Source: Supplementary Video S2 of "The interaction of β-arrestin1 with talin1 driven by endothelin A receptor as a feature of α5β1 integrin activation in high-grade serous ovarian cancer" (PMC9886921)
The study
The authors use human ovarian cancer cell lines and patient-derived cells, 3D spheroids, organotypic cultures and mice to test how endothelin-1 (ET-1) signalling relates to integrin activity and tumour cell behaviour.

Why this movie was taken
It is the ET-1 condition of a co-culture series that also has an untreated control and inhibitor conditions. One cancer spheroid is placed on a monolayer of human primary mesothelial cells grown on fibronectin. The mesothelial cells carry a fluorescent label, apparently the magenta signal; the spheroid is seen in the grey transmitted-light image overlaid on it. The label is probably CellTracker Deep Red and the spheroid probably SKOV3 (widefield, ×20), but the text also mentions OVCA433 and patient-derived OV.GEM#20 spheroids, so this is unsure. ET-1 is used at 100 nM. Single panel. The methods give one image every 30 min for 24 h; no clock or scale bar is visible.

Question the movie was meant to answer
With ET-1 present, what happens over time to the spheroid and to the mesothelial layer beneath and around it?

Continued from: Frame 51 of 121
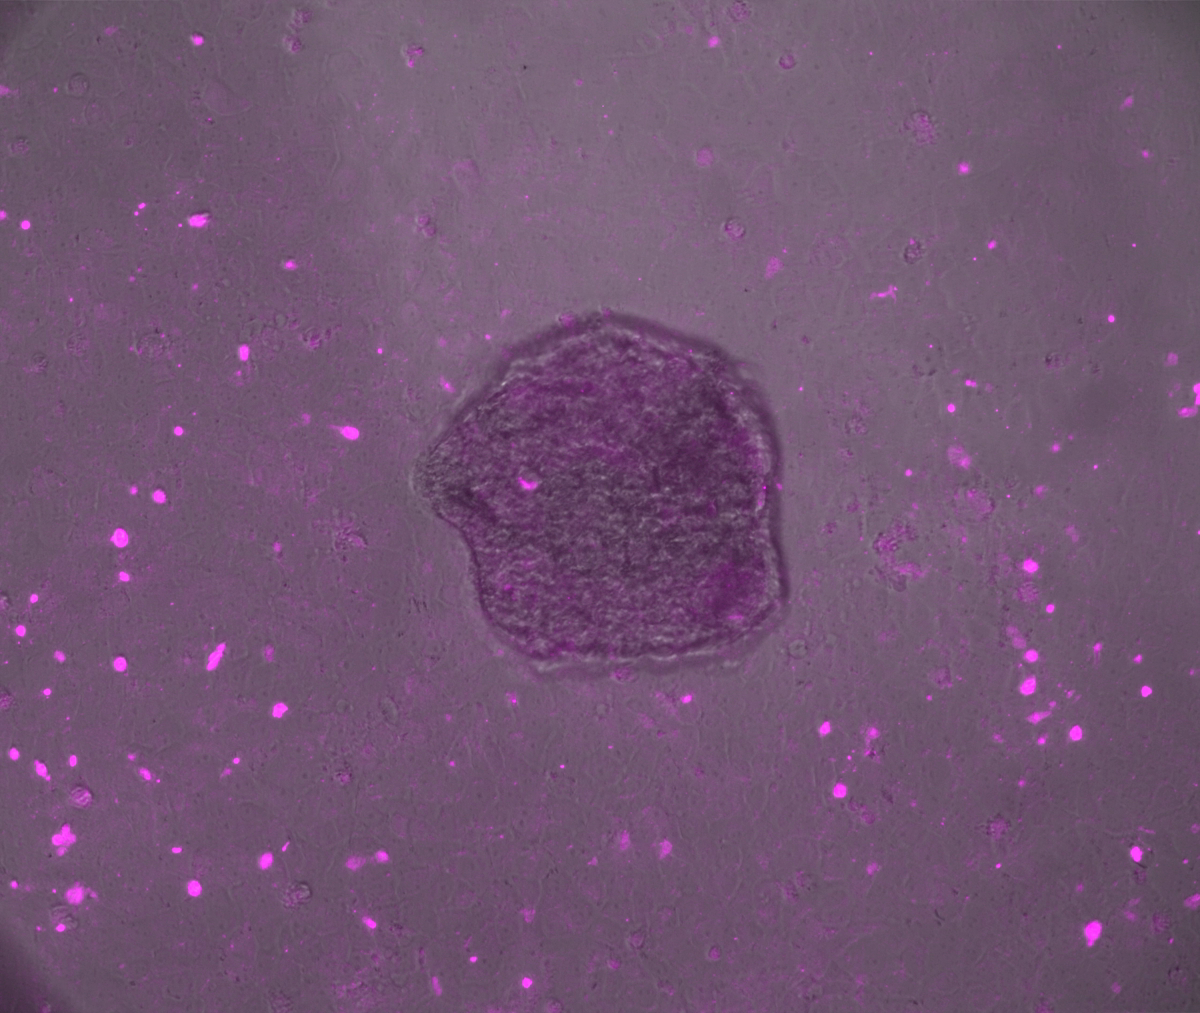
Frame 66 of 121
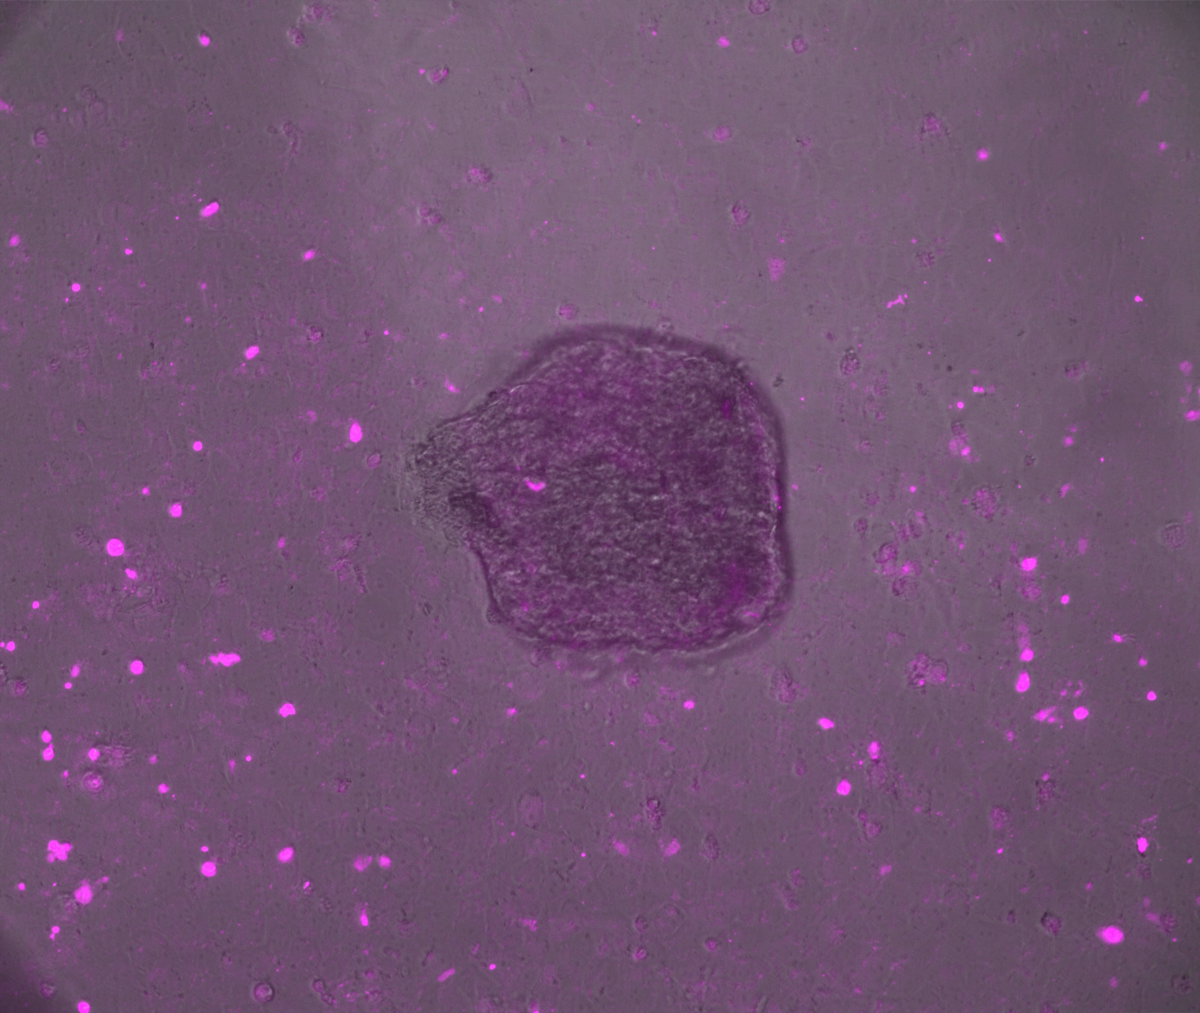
The spheroid is spreading at one site, and the cleared area is growing with it. The knob has become a wider, fan-shaped, granular skirt of cancer cells, and the label-free gap beneath it has enlarged to match. Continued growth in one direction makes a focus change or brief blebbing unlikely. Cells there are probably flattening and crawling as integrin adhesions hold and actin pushes the margin forward, displacing mesothelial cells as they go. The dark crease behind them may mark where the cohesive mass is being deformed.

Beneath the main mass the central opening covers about a quarter or slightly more of the footprint. Labelled cells along the far side now form a narrow brighter line near the spheroid's edge, as if mesothelial cells there were being crowded against the rim. A bridge of labelled cells still separates this opening from the one under the skirt.

Elsewhere the top has rounded and the lower border has drawn in, so visible spreading comes from one foothold while clearing also continues out of sight below. Labelled bodies ahead of the skirt have barely moved once whole-field drift is discounted, so displacement stays local. ET-1's contribution still needs the control.

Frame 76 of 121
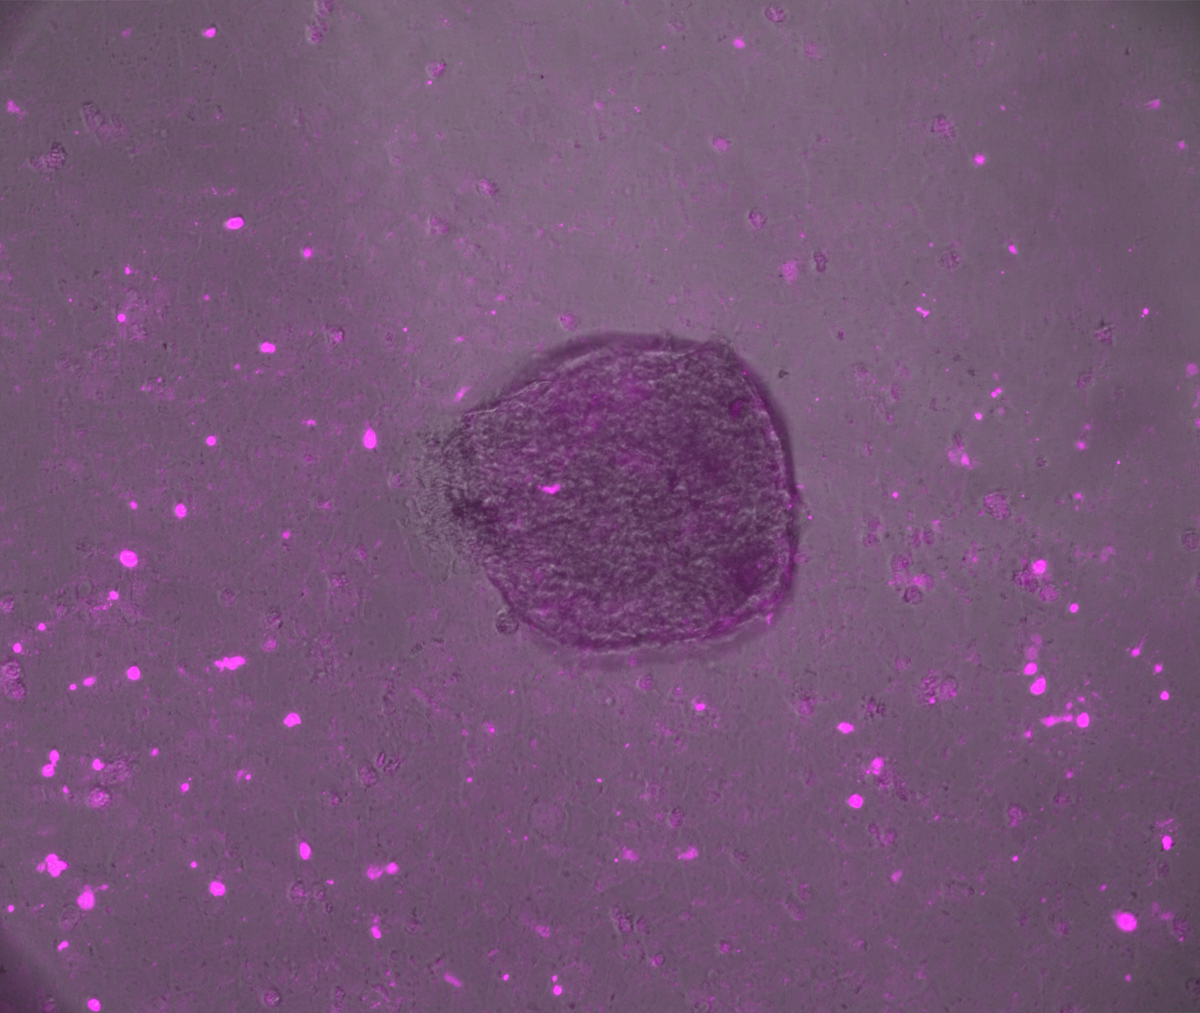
The foothold is broadening over cleared ground. Cancer cells are joining the skirt along more of that flank, and the label-free area beneath it has lengthened along the same border, although the skirt's tip has advanced little once field drift is discounted. The notch beside it has largely filled and the crease behind it has softened into a dark band, as if cells were being fed from the mass into the spreading zone while new adhesions give neighbours traction.

The central opening now covers about 30% of the footprint. Mesothelial label is increasingly reduced to a patch on one side and a bright, narrow band along the far and lower edges, which suggests that retracted cells are collecting at the rim.

The rest of the spheroid keeps a smooth, even rounder border, and its projected area is at about its smallest, some 13% below that early in the movie. Compaction from above and clearing below therefore go together. A round body beside the skirt on the lower flank could be a shed cancer cell or a blebbing mesothelial cell. Bodies farther out mostly follow the drift.

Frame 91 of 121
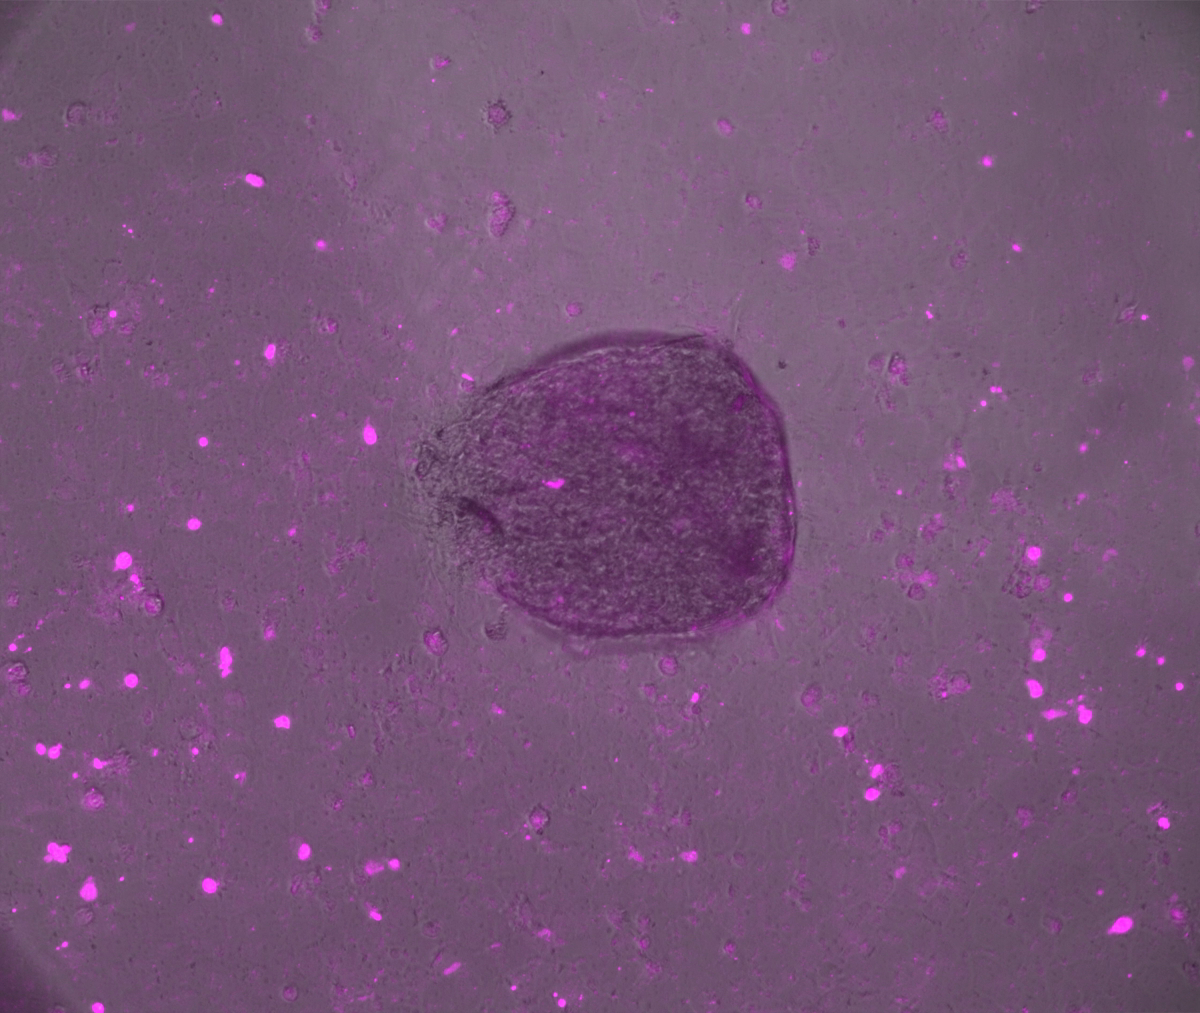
The clearing under the spheroid is becoming one broad opening. The central hole and the one under the skirt are joining as the bridge of labelled cells between them breaks up, and together they cover about two-fifths of the footprint. What remains of the mesothelial sheet is a dim patch toward one side and a thin, bright line that traces the far and lower borders. Such a line is what displaced cells would form if they had retracted and piled up at the tumour's edge.

Above it, cancer cells consolidate their foothold more than they extend it. The flank tapers into the skirt, so the spheroid looks drawn toward that side, and granular cells form a continuous slope. Adherent cells are probably pulling on neighbours still joined by cell contacts; the dark band has sharpened again into a short curved crease, consistent with folding under this strain. The skirt's tip has not advanced and may have drawn back slightly, with a few rounded cells near it.

The bright body just ahead of the skirt has hardly moved. Farther away, an elongated body rotated in place and new blebbed bodies appeared, so layer remodelling is not confined to the foothold.

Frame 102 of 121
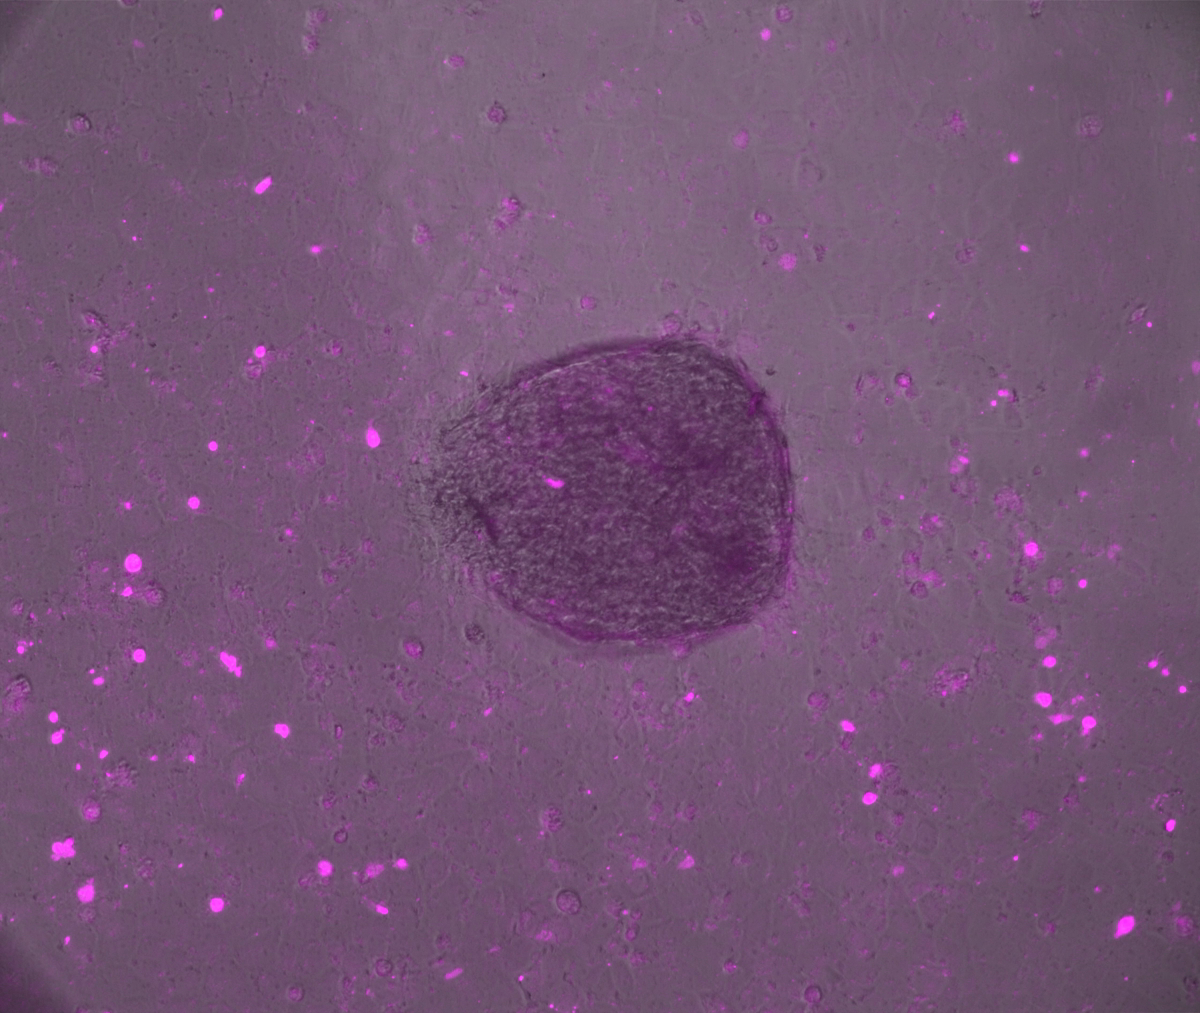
The mesothelial sheet is losing its last large patch under the spheroid. Labelled cells that persisted toward one side of the footprint have thinned and dimmed, while the bright label line along the far and lower rim remains. The opening beneath the main mass and the one under the skirt now read as one uneven cleared area, bounded by crowded mesothelial cells.

On the skirt side the cancer cells form a broader, granular slope, the crease has shrunk and shifted toward the mass, and the rounded cells at the tip are no longer distinct. Loosened cells there have probably settled into a continuous sheet still joined to the mass. The tip itself has not advanced.

At the shoulder opposite the skirt, the once-smooth border has become ragged, with small rounded cells and fine radial streaks. Because mesothelial label is concentrated along this border, the streaks could be retracted mesothelial cells as easily as new cancer-cell protrusions; sharper focus on the layer also contributes.

Two round bodies below the skirt have both moved outward by a similar amount, a hint of local displacement. Other bodies shift in mixed directions, so there is no general push.

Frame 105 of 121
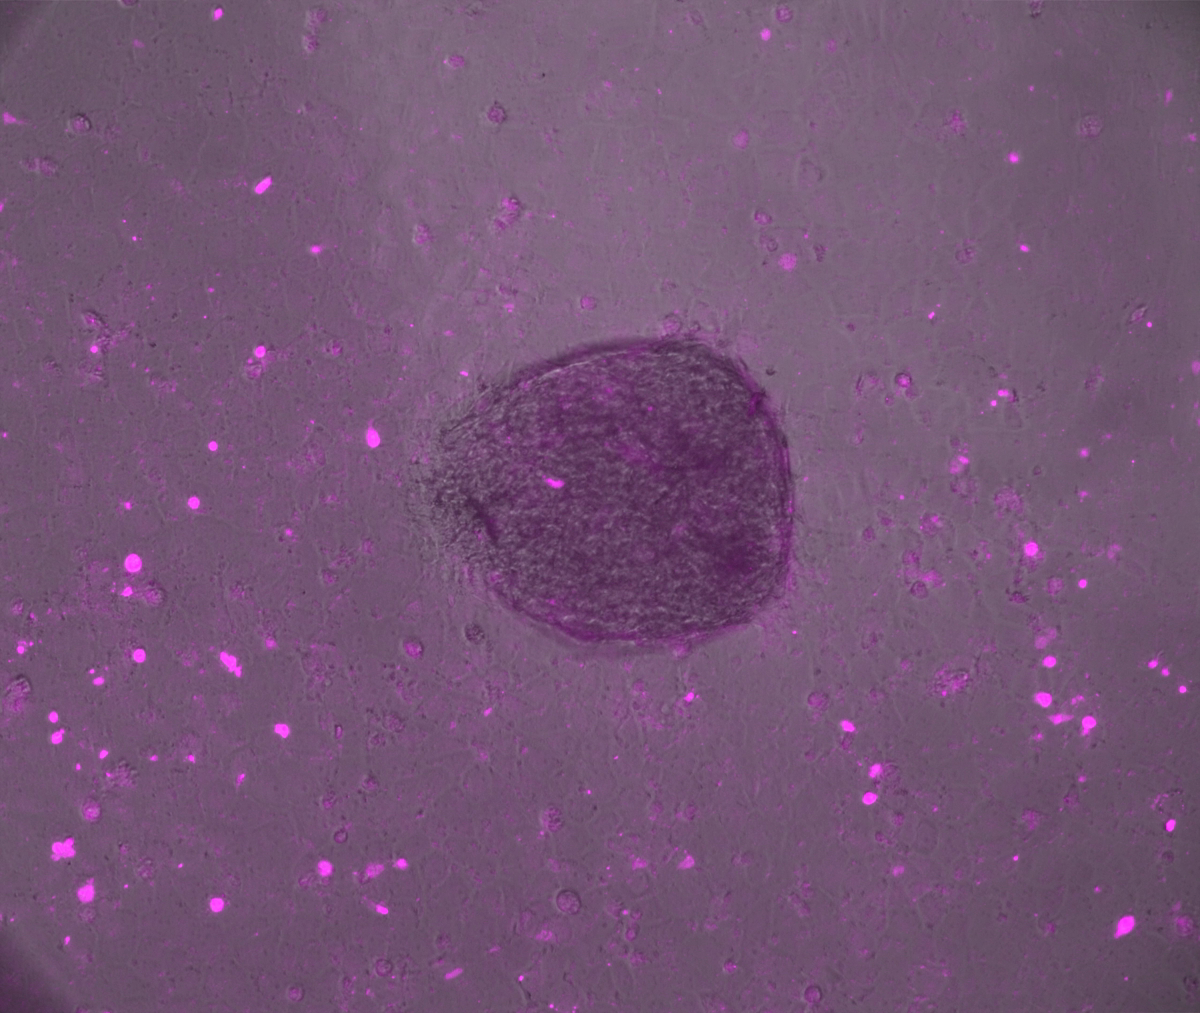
Neither the cancer cells nor the mesothelial layer changes over this interval, because the frames hold one recorded image. The skirt, its short crease and the ragged opposite shoulder look the same, and beneath the mass the cleared area keeps its extent, with the same fading patch of label and the same bright rim of crowded mesothelial cells. Even the loosely held bodies, which drifted and rotated over earlier intervals, stay exactly in place.

This is therefore not a biological pause. It cannot show that the foothold has stalled or that clearing has stopped. Nor does it independently confirm the fine radial streaks at the shoulder as cancer-cell protrusions or as mesothelial cells, or test whether the two round bodies below the skirt are being displaced. Those readings stay tentative until the cells are seen at a later time.

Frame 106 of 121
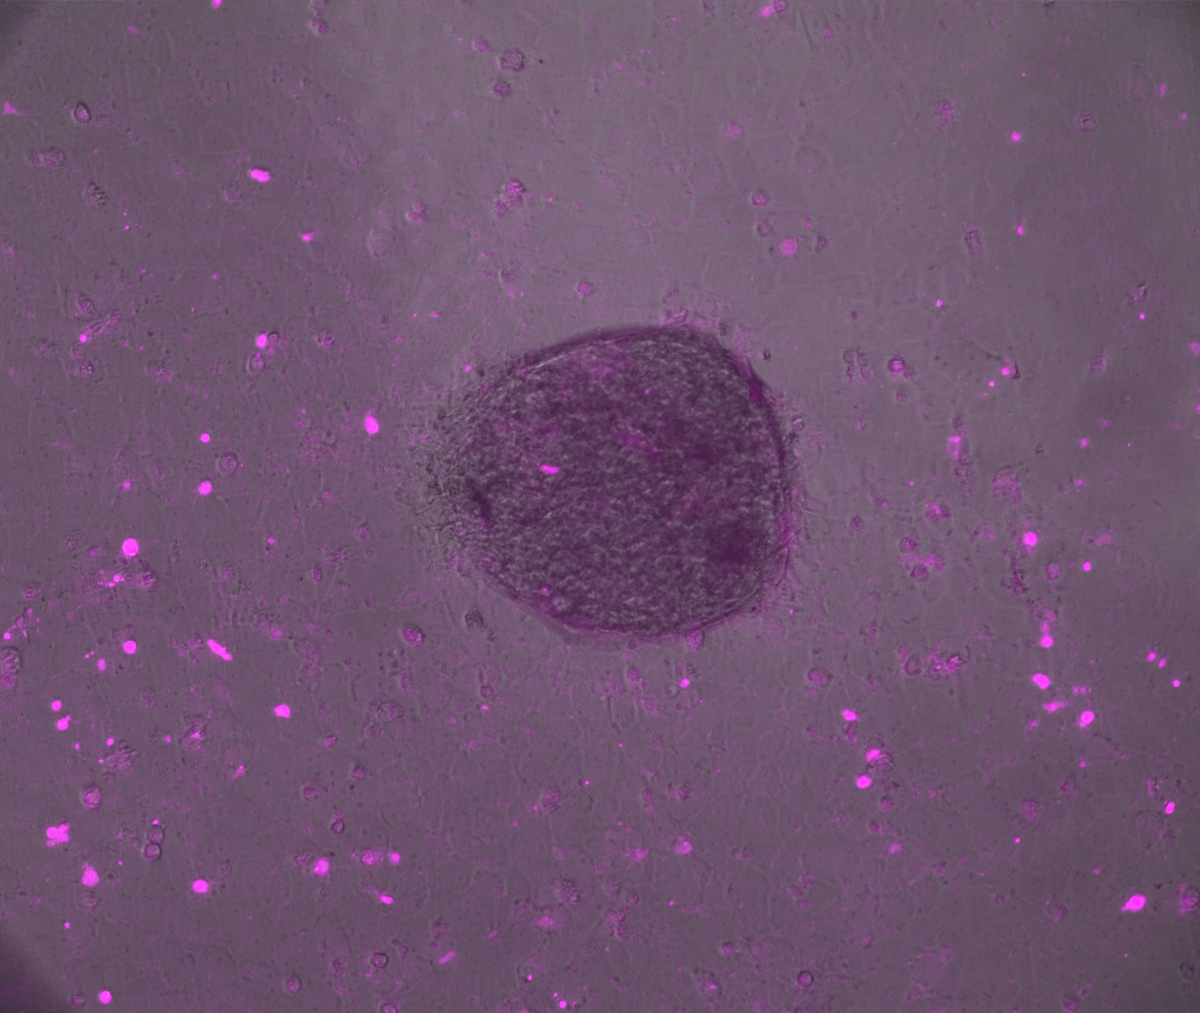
The mesothelial layer beneath the spheroid now looks largely cleared. In this newly recorded image the last labelled patch under the mass has faded to scattered specks, leaving a broad, even, label-poor area over roughly two-thirds of the footprint, enclosed by a bright rim along the far and lower borders. A shift of focus or intensity may exaggerate the step, since the whole field dimmed, but the texture of labelled cells is gone from most of the footprint.

The cancer cells hold their foothold; the skirt has gained little ground after allowing for field drift, and its crease persists. At the opposite shoulder the ragged rim and fine radial streaks persist, and a frayed fringe shows lower down that flank. It overlies clumps of mesothelial label, so cancer-cell protrusions and retracted mesothelial cells are probably mixed there.

The two round bodies below the skirt moved only with the field, so the hint of local displacement gains no support. Far from the tumour, new rounded, vesicle-like bodies appear, an elongated body straightens, and one labelled cluster looks more fragmented. Such scattered remodelling fits stressed or dying mesothelial cells, or debris, better than contact with the tumour.

